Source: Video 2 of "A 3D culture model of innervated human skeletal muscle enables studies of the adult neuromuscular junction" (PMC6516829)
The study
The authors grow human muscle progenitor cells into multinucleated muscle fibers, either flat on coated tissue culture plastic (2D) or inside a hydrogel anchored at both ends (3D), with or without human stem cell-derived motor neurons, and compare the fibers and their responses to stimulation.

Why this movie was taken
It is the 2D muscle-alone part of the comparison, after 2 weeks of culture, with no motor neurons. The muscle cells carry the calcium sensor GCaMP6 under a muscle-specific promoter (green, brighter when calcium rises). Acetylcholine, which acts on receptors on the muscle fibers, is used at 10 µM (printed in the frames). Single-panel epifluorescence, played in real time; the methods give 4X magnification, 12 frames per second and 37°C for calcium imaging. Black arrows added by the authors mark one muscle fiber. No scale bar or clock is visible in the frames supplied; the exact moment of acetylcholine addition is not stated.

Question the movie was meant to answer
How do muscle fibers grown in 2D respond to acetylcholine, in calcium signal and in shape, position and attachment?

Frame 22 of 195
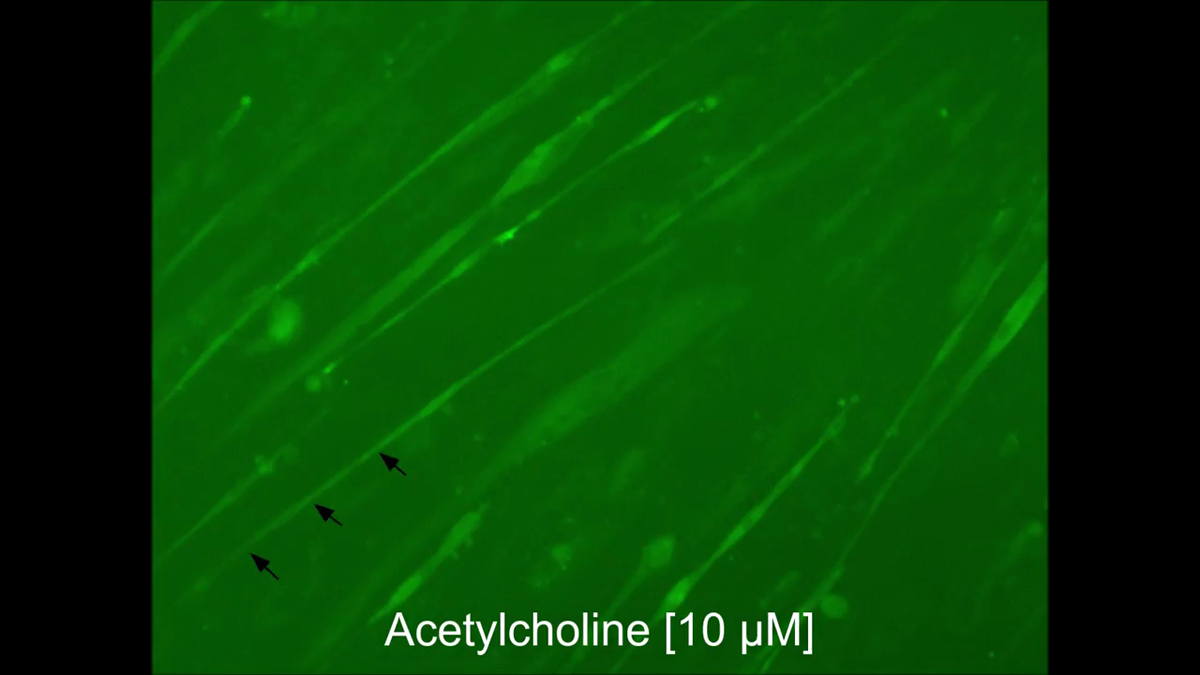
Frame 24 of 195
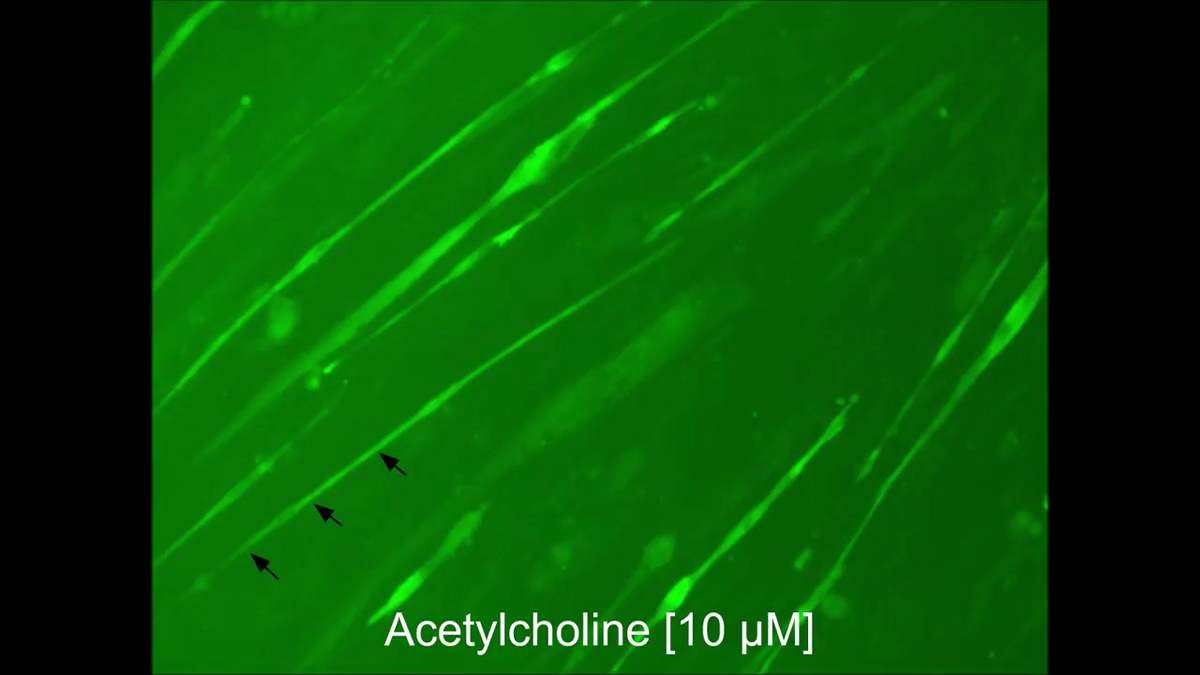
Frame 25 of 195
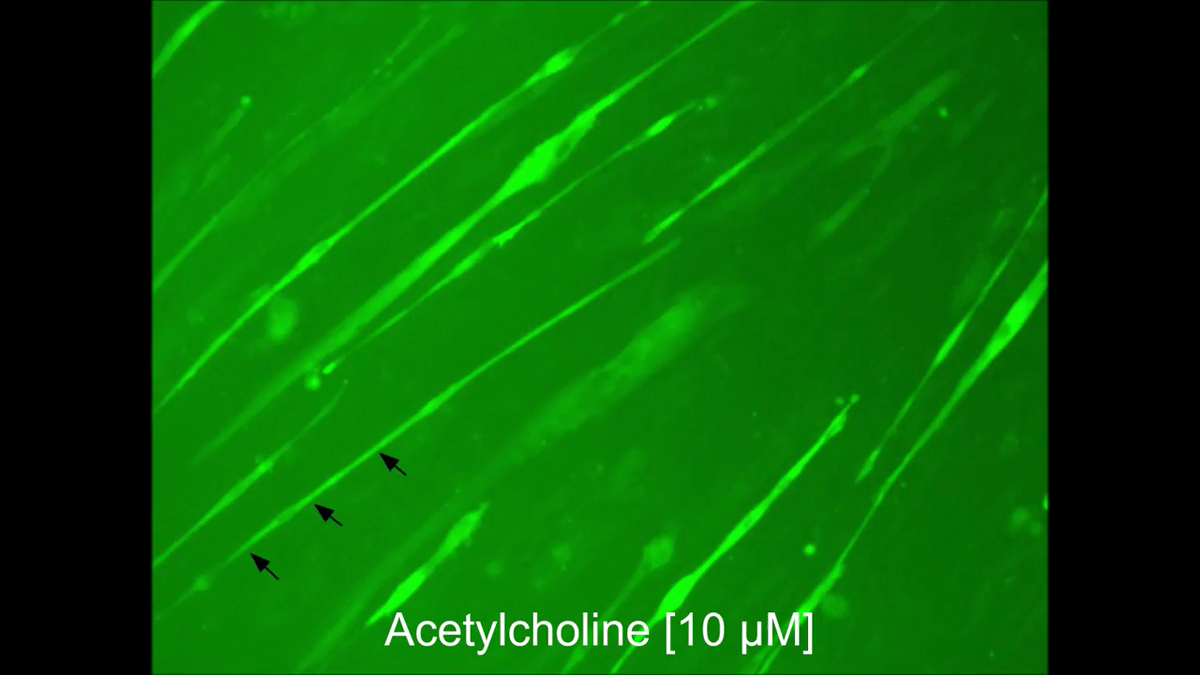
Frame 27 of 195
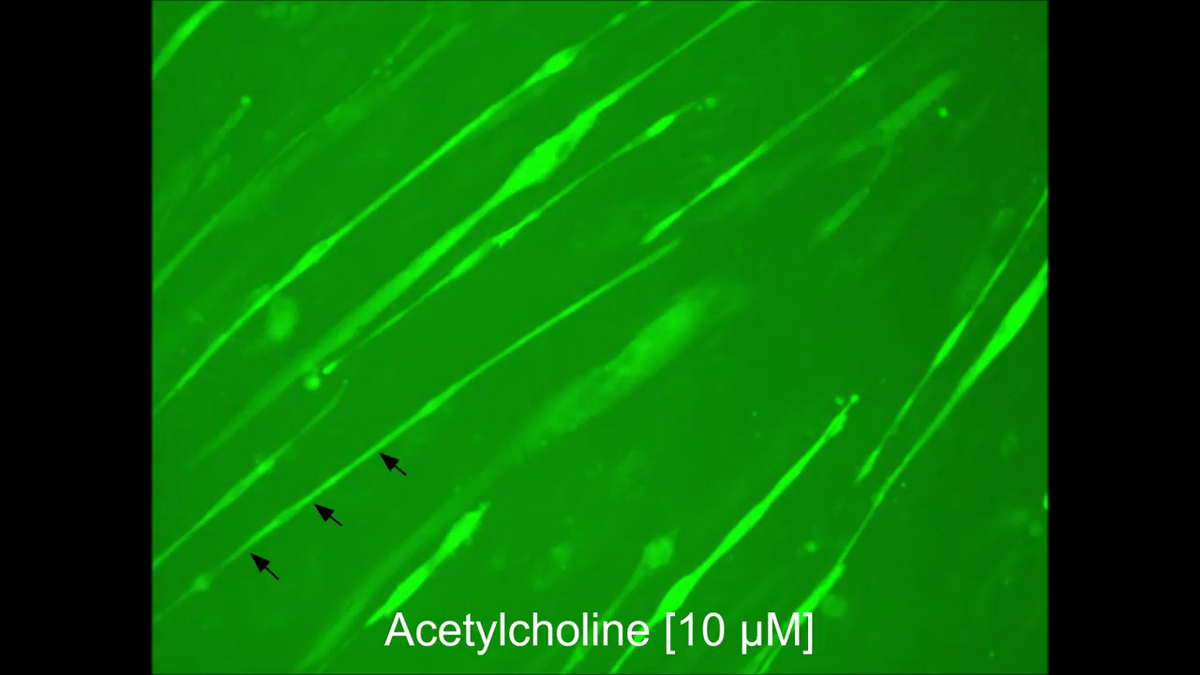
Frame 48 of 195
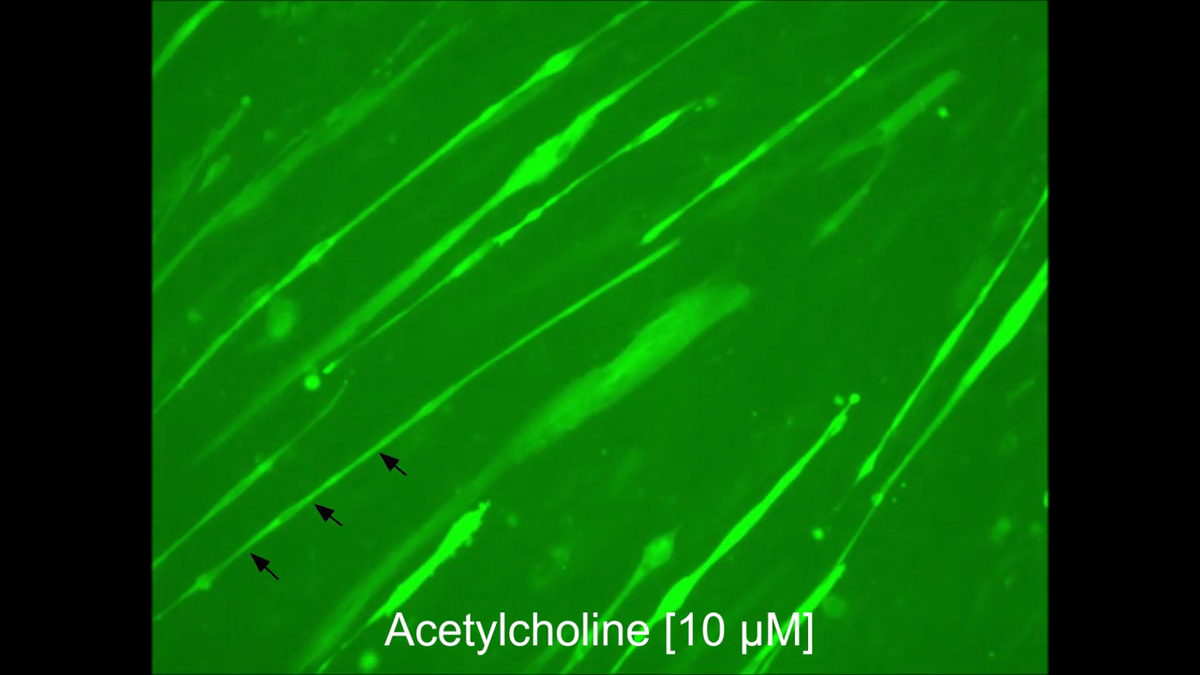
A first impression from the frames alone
Adhesion fails seconds after the calcium plateau, preceded by slow creep. Frames show GCaMP6 high along the arrowed fiber by about frames 25-28, but the lower end begins sliding clearly only around frames 78-95, after a barely visible creep, and the free segment buckles by frame 106. In general, calcium activates myosin in well under a second, so force probably did not arrive late. Inference: sustained load wears down the adhesions bond by bond until they peel (delayed rupture), or tension rises slowly in immature sarcomeres. The delay could measure how long anchorage on plastic lasts under a held contraction. The initial release may lie outside the field.

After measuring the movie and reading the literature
One muscle fiber lets go after a delay
After acetylcholine, one flat-cultured human muscle fiber lit up, part of it crept slowly for about 39 camera images, and then its lower end came free abruptly and was reeled in; why it waited is not settled by this movie.

What is missing comes first. Force, adhesion state, a myosin block, a 2D vehicle control and further fibers are all absent, and my calls are spent. The cause of the delay is therefore untested, and everything below concerns one fiber in one movie.

A muscle fiber on coated plastic pulls on a surface that does not yield. The authors already report that acetylcholine damaged or released fibers in 2D, citing this movie. The first reader noticed a wait before the release.

The wait is there, in 1 of 1 arrowed fiber. Calcium rises at about frame 24. The lower swelling creeps at 0.112 px per frame over frames 45-81. Between frames 82 and 84 the end comes free and runs at about 3.5 px per frame. That is about 39 distinct images after the rise, roughly 3.3 s if those are the 12 fps captures. The freed part shortens by about 17% between two marks and then buckles; the upper part holds. Of eight reference points elsewhere, seven stayed still over frames 60-99 and one, near another fiber tip, moved about 2 px without any release seen. Slow creep may therefore not always lead to release.

Does the creep announce failure by speeding up? Not for the swelling over the whole window: a straight line wins clearly, and injected acceleration was always detected. But over the last 13 images the 160 px mark fits acceleration better and the swelling is a tie. A short final acceleration remains possible.

Was the load already steady? Calcium was not uniform: the middle rose first, and the upper end took until frames 55-64 to reach 90%. A mid-fiber mark also moved toward the lower end while the swelling moved the other way, so part of the creep is internal shortening. This suggests load was still building. Against it, the late end is not the one that released, and calcium near the released end reached 90% by about frames 27-36. I prefer rising load only slightly over adhesion wear, or both together.

Other limits: the end lies at the image edge, so tearing outside the field cannot be separated from detachment. Fluid addition sweeps debris away at calcium onset, and a blurred object enters near the releasing end at about the time of release. The one drifting object tracked shows no surge. Video 8, a different 2D culture and dose, shows no retraction in 485 blocks.

Contraction-linked detachment over days is known. What is left as new is the timing of one release.

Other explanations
1. Adhesion wear-out under a held load (the first reader's main reading), about 25%. For: the delay, and early calcium near the released end; at 160 px the last 13 images fit acceleration better. Against: the swelling's full pre-release track is linear by a test that finds injected acceleration; load not shown constant. Not excluded.
2. Rising load on a weakening adhesion together, about 25%. Not separable here from either alone.
3. Fluid addition as main cause or trigger, about 15%. For: debris is swept away at calcium onset, frames 21-30; one object keeps drifting upward about 0.4-0.5 px/frame around release; a blurred object enters at the left edge close to the releasing end at about frames 82-90; no 2D vehicle control. Against: no surge in the one tracked drifting object; the edge object advances about 0.5 px/frame in the kymograph while the fiber runs about 3.5 px/frame along its own axis. Flow at the attachment itself was not measured.
4. Tearing outside the field rather than detachment: cannot be told apart, because the end lies at or beyond the image edge. It can combine with any of the above.
5. Drift or display artefact: rejected. Light damage: untested.

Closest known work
Nearest: PMC6516829 (source; passages opened) reports release after acetylcholine in this movie, without timing. What is left as new is the timing and speed in one fiber.
PMC11047953 (passages opened): contractions detach human iPSC-derived muscle; peeling over days, slowed by metalloproteinase inhibitors. Same: contraction-linked release. Differs: days, no single-fiber kinetics.
PMC4924097 (passages opened): C2C12 myotubes delaminate from synthetic substrates in about a week. No kinetics.
PMC10933735 (passages opened): model of creep and delayed failure of gels under constant stress, with final acceleration. Not cells; that stage is not resolved here.
PMC4096842 (abstract only): zebrafish muscle detaches on contraction without thrombospondin-4.
PMC6857480 (abstract only): cell detachment under shear, review.

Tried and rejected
Log-divergent creep for the swelling over frames 45-81: rejected; for the late window: undecided, and favoured at 160 px. Drift: at most 0.3 px. The 2D tracker locked in 1-px steps, so rates come from the 1D tracker. Block matching in the main movie gave false matches along fibers and is not used. First block script failed on an argument. Flow surge: not seen in one drifting object; two other tracks were stationary or slow, one gave no track. Seven literature searches found no single-fiber release timing.

